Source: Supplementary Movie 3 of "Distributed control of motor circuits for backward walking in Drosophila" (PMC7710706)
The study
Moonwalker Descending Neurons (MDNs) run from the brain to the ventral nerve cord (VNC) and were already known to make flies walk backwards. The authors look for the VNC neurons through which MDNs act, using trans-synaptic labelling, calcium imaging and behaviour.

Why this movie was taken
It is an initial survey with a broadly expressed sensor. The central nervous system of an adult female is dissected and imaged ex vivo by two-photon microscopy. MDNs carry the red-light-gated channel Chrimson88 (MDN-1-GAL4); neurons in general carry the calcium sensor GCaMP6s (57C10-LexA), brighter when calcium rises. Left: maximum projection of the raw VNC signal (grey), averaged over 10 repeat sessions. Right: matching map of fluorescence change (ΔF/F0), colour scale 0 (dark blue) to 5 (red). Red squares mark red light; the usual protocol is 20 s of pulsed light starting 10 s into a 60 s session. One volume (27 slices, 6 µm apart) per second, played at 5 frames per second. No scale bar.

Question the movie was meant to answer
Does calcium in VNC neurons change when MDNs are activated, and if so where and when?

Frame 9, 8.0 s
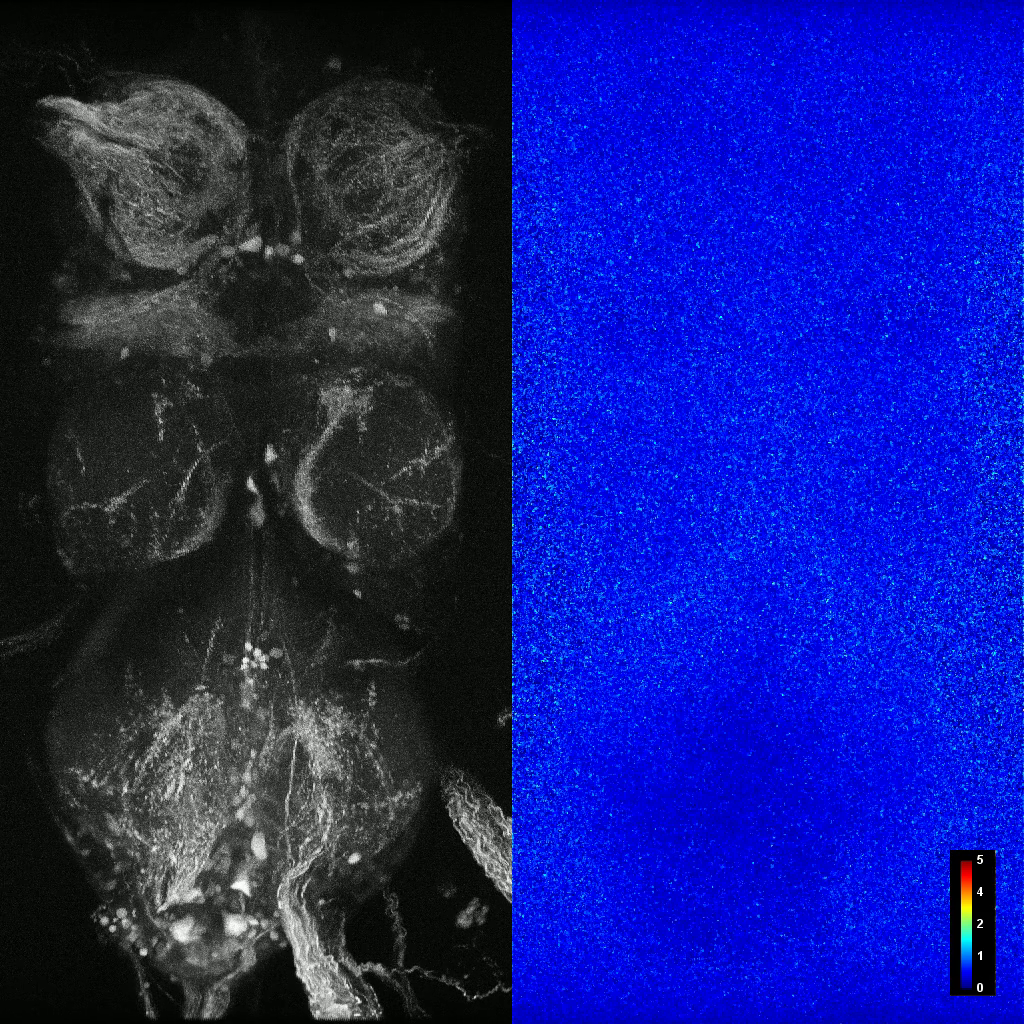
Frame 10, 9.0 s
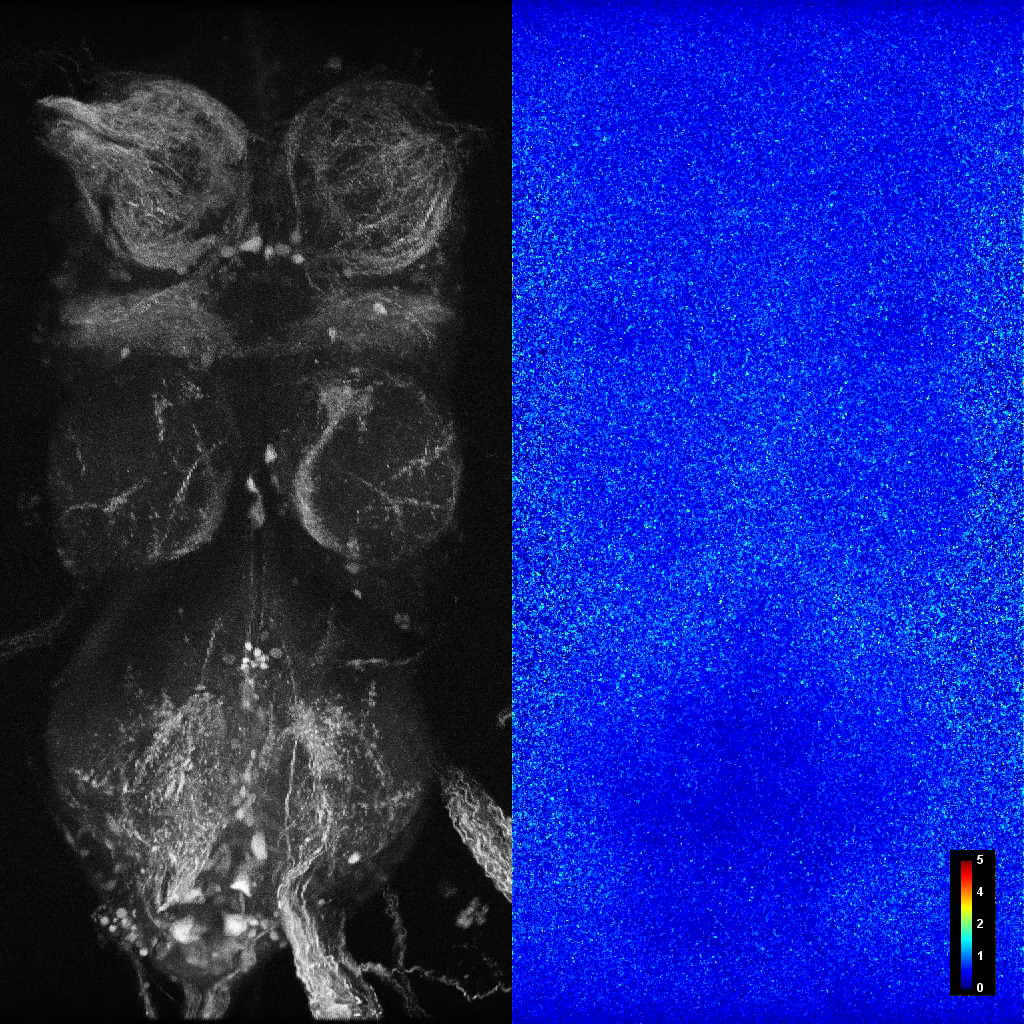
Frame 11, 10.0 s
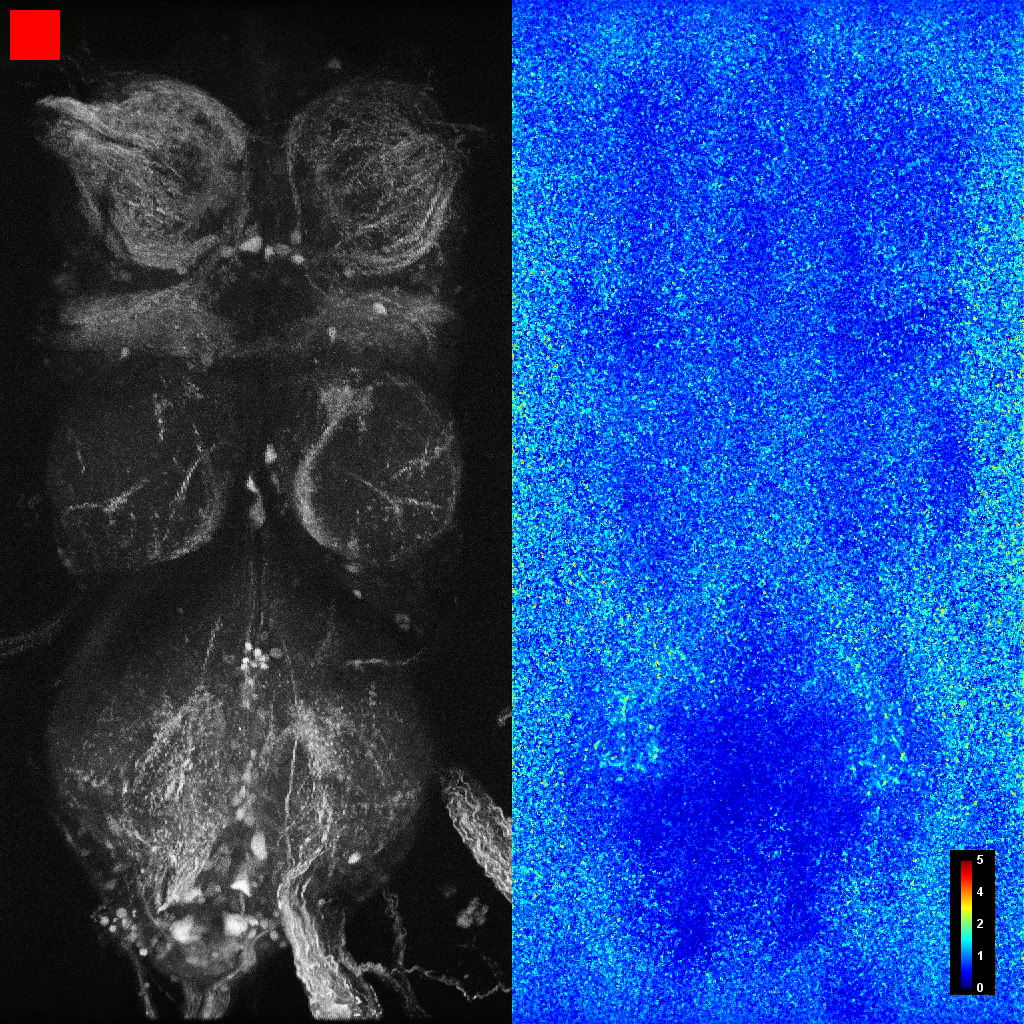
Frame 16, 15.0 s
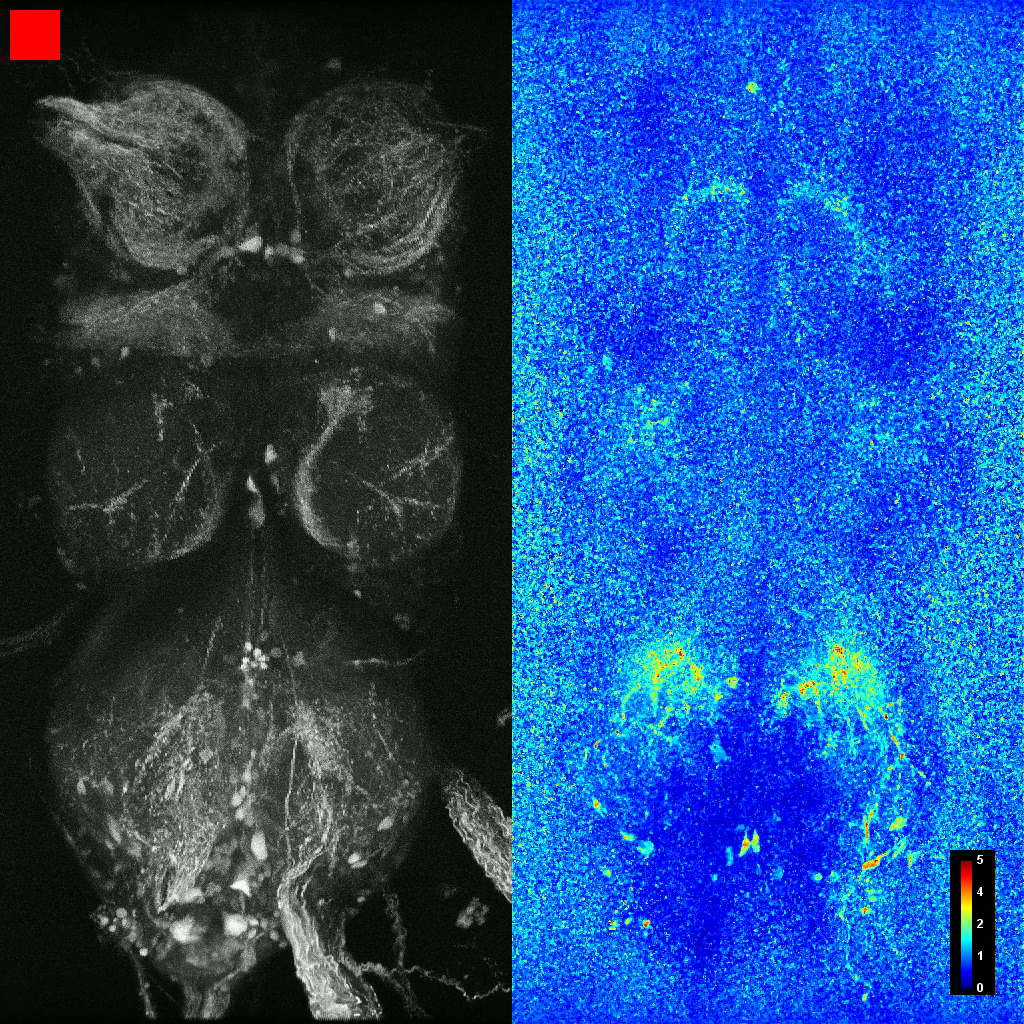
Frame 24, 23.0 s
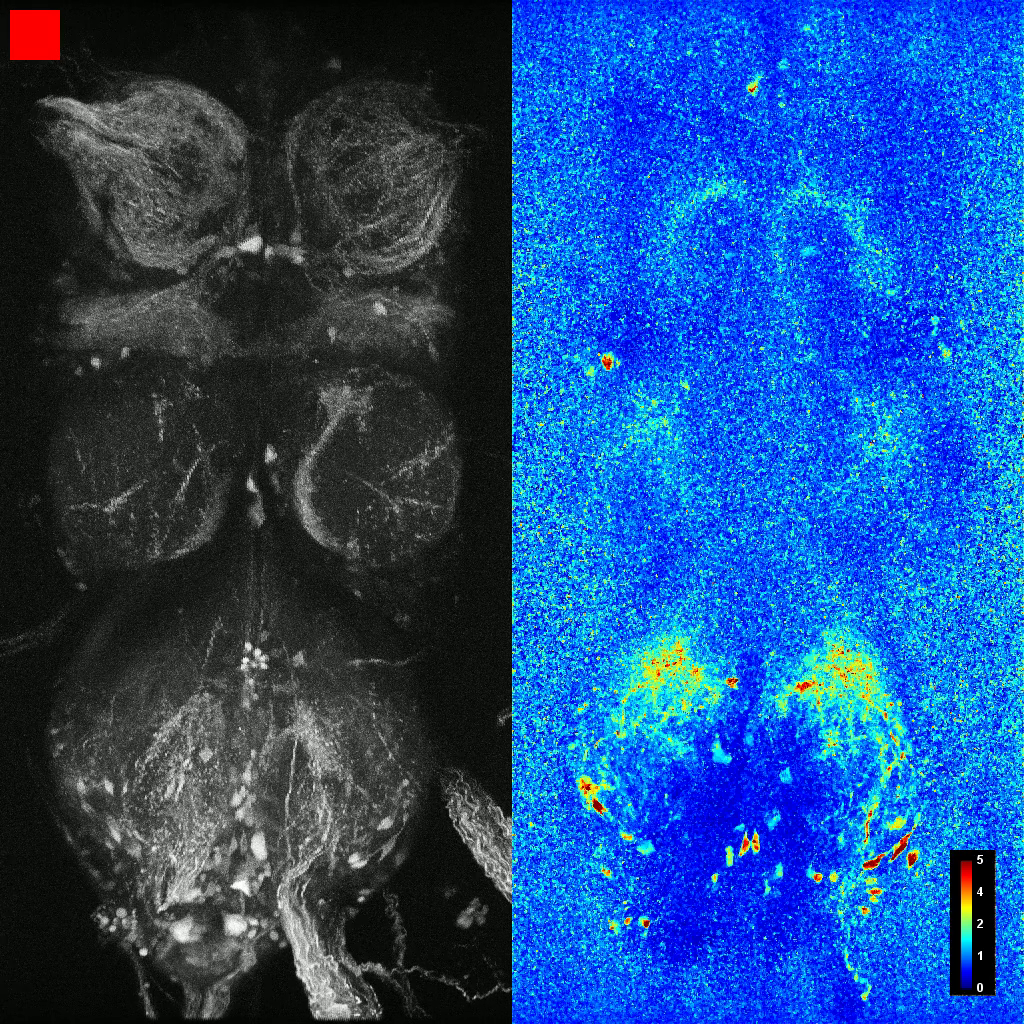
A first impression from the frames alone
The first arbors to respond are also the first to fade, and later activity may occupy different neurites. Frames: granular lateral patches appear at 10 s, are strong on both sides at 11 s, and are clearly weaker by 13-15 s while the anterior neuropil stays high. Later lateral signal looks more like thin linear fibres running toward the somata than the original fine patches. An earlier note read the later recovery as the same neurites regaining strength; the frames leave room for two sets. Inference: an early phasic pool, perhaps for starting a leg movement, could be shut down by inhibition or adaptation while a tonic pool continues; MDN terminals with synaptic depression are another candidate. Scan order may explain the 10 s onset but not the fade.

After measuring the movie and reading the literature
Some hind-leg nerve branches answer, then partly fade
In one fly, when the "walk backwards" neurons are switched on for 20 s, fine nerve branches at the sides of both hind-leg centres brighten within about two seconds and then lose roughly a quarter to a third of their signal while the light is still on; nearly half of the fading spots later regain it, and the strongest late gain lies elsewhere, in fibres and cell bodies that look partly like motor neurons.

Two things could not be tested, because slices and single sessions are not available: whether the fading and the late signals belong to different cells, and why the signal fades. The fade itself can be measured.

MDNs are command-like neurons; light keeps them on. The anterior hind-leg neuropil follows, jumping up and then creeping higher. The lateral neuropil does not. Pixels chosen only for lighting up in the first illuminated volume peak in the next, then lose about a third on the left (1.12 to 0.76) and a quarter on the right (1.32 to 1.01) within five seconds. Counted in blocks, 67 of 94 lateral ones fade, against 6 of 78 anterior ones.

Stray light does not explain it: uncorrected values fall by 0.30 and 0.24, margins change by -0.08 and +0.06. In-plane movement is at most 0.2 pixel. Some measurements go the other way. In the raw panel lateral blocks still fade more often (60 of 88), but 29 of 77 anterior ones do too. On the right, fine-structure contrast barely falls, and corrected values in nearby silent tissue fall by 0.12. The lateral lead at onset is slight and could be slice timing.

Is the later signal in other neurites? Partly. The maps of loss and of later gain each repeat between frames but do not match, and fading blocks gain less than their neighbours. Yet 31 of 67 fading blocks regain 95% of their peak, while 27 stay below 85%. Both a shared dip-and-recovery and a separate late set fit, and a projection can mix them. I put partly different neurites at 0.55.

Some of the late signal is probably ordinary: LUM9 motor neurons ramp slowly on similar lateral fibres, and glutamatergic imaging shows such fibres and somata. That is resemblance, not identification. LBL40 and LUL130 also answer in the first volume and mostly stay flat or rise, which argues against a general loss of MDN drive, though with a different Chrimson and driver. MDN terminals fit poorly, being mostly anterior.

The paper says dynamics vary and plots a peak-then-sag for MF13 in T1; I saw no excited hind-segment trace of that shape. Supp Fig 2 shows only maximal responses. My searches found no report elsewhere.

So: a real partial fade, in one fly averaged over ten sessions. Phasic responses to steady drive are a known kind; cell type, inhibition, synaptic depression and any role in starting a step are untested. Slice-resolved traces would come first, then receptor blockers.

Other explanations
1) Stray red light or its correction: tested; uncorrected drops 0.30 and 0.24 against -0.08 and +0.06 in margins; the right side may be overestimated by up to about 0.1. 4%. 2) Motion or focus: in-plane at most 0.2 px; axial shift not testable in a projection. 5%. 3) Same neurites dip and regain: for, 31 of 67 fading blocks regain 95% and f11-selected pixels regain their mean level; against, 27 of 67 stay below 85%, fading blocks gain less than non-fading ones, loss and gain maps do not match. About 35% as the main account. 4) MDN drive falling overall (Chrimson desensitisation, MDN adaptation): against as sole cause, dF in anterior T3 rises and Movies 5 and 7 are flat or rising, but those use CsChrimson and another driver, and raw anterior blocks also fade in part (29/77), which leaves room for a shared component. 15%. 5) MDN terminals: mostly anterior in Fig 2a, with some lateral branches in Figs 5a and 6a. 10%. 6) Slice timing: can explain the f11 onset order (LBL40 and LUL130 also appear in f11), not the fade. These are not exclusive.

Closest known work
Nearest: PMC7710706 (source, opened). Same stimulus and sensor; it plots a peak-then-sag in MF13 of T1 and slow ramps in LUM9 motor neurons. Left as new: a bilateral partial fade in lateral T3 neuropil, in one fly, cell type unknown. PMC6197219 (opened at search words): MDN axon activity goes with backward walking in behaving flies; nothing on downstream leg-neuropil time course in the passages read. PMC13384506 (opened at search words): connectome of MDN targets including putative inhibition; no dynamics. PMC12844901 (opened; no match for phasic, transient, MDN or calcium imaging). Abstract openings only: PMC6097840 (larval MDNs activate backward and inhibit forward crawling) and PMC4831330 (adaptation to sustained odour in the fly olfactory system; same kind of response, other circuit).

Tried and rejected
Repeated frames, colour-bar misreading (labels rounded, axis linear 0-5), stray-light drift, in-plane motion and selection bias do not explain the fade. T1 and T2 regions show no comparable fade. My earlier split by low late signal (left 0.95 -> 0.50 -> 0.67; right 1.06 -> 0.61 -> 0.73) selects on the outcome, so it cannot prove that early pixels fail to recover; a check replaces it. An earlier count in the same direction against two sets: 49% of left and 31% of right blocks dip then regain. NMF gave an early-peaking component that also rises again late, which does not separate two clean sets. Dropped: strict 'first to respond', disappearance of the signal, and 'recovery mostly in other neurites'.

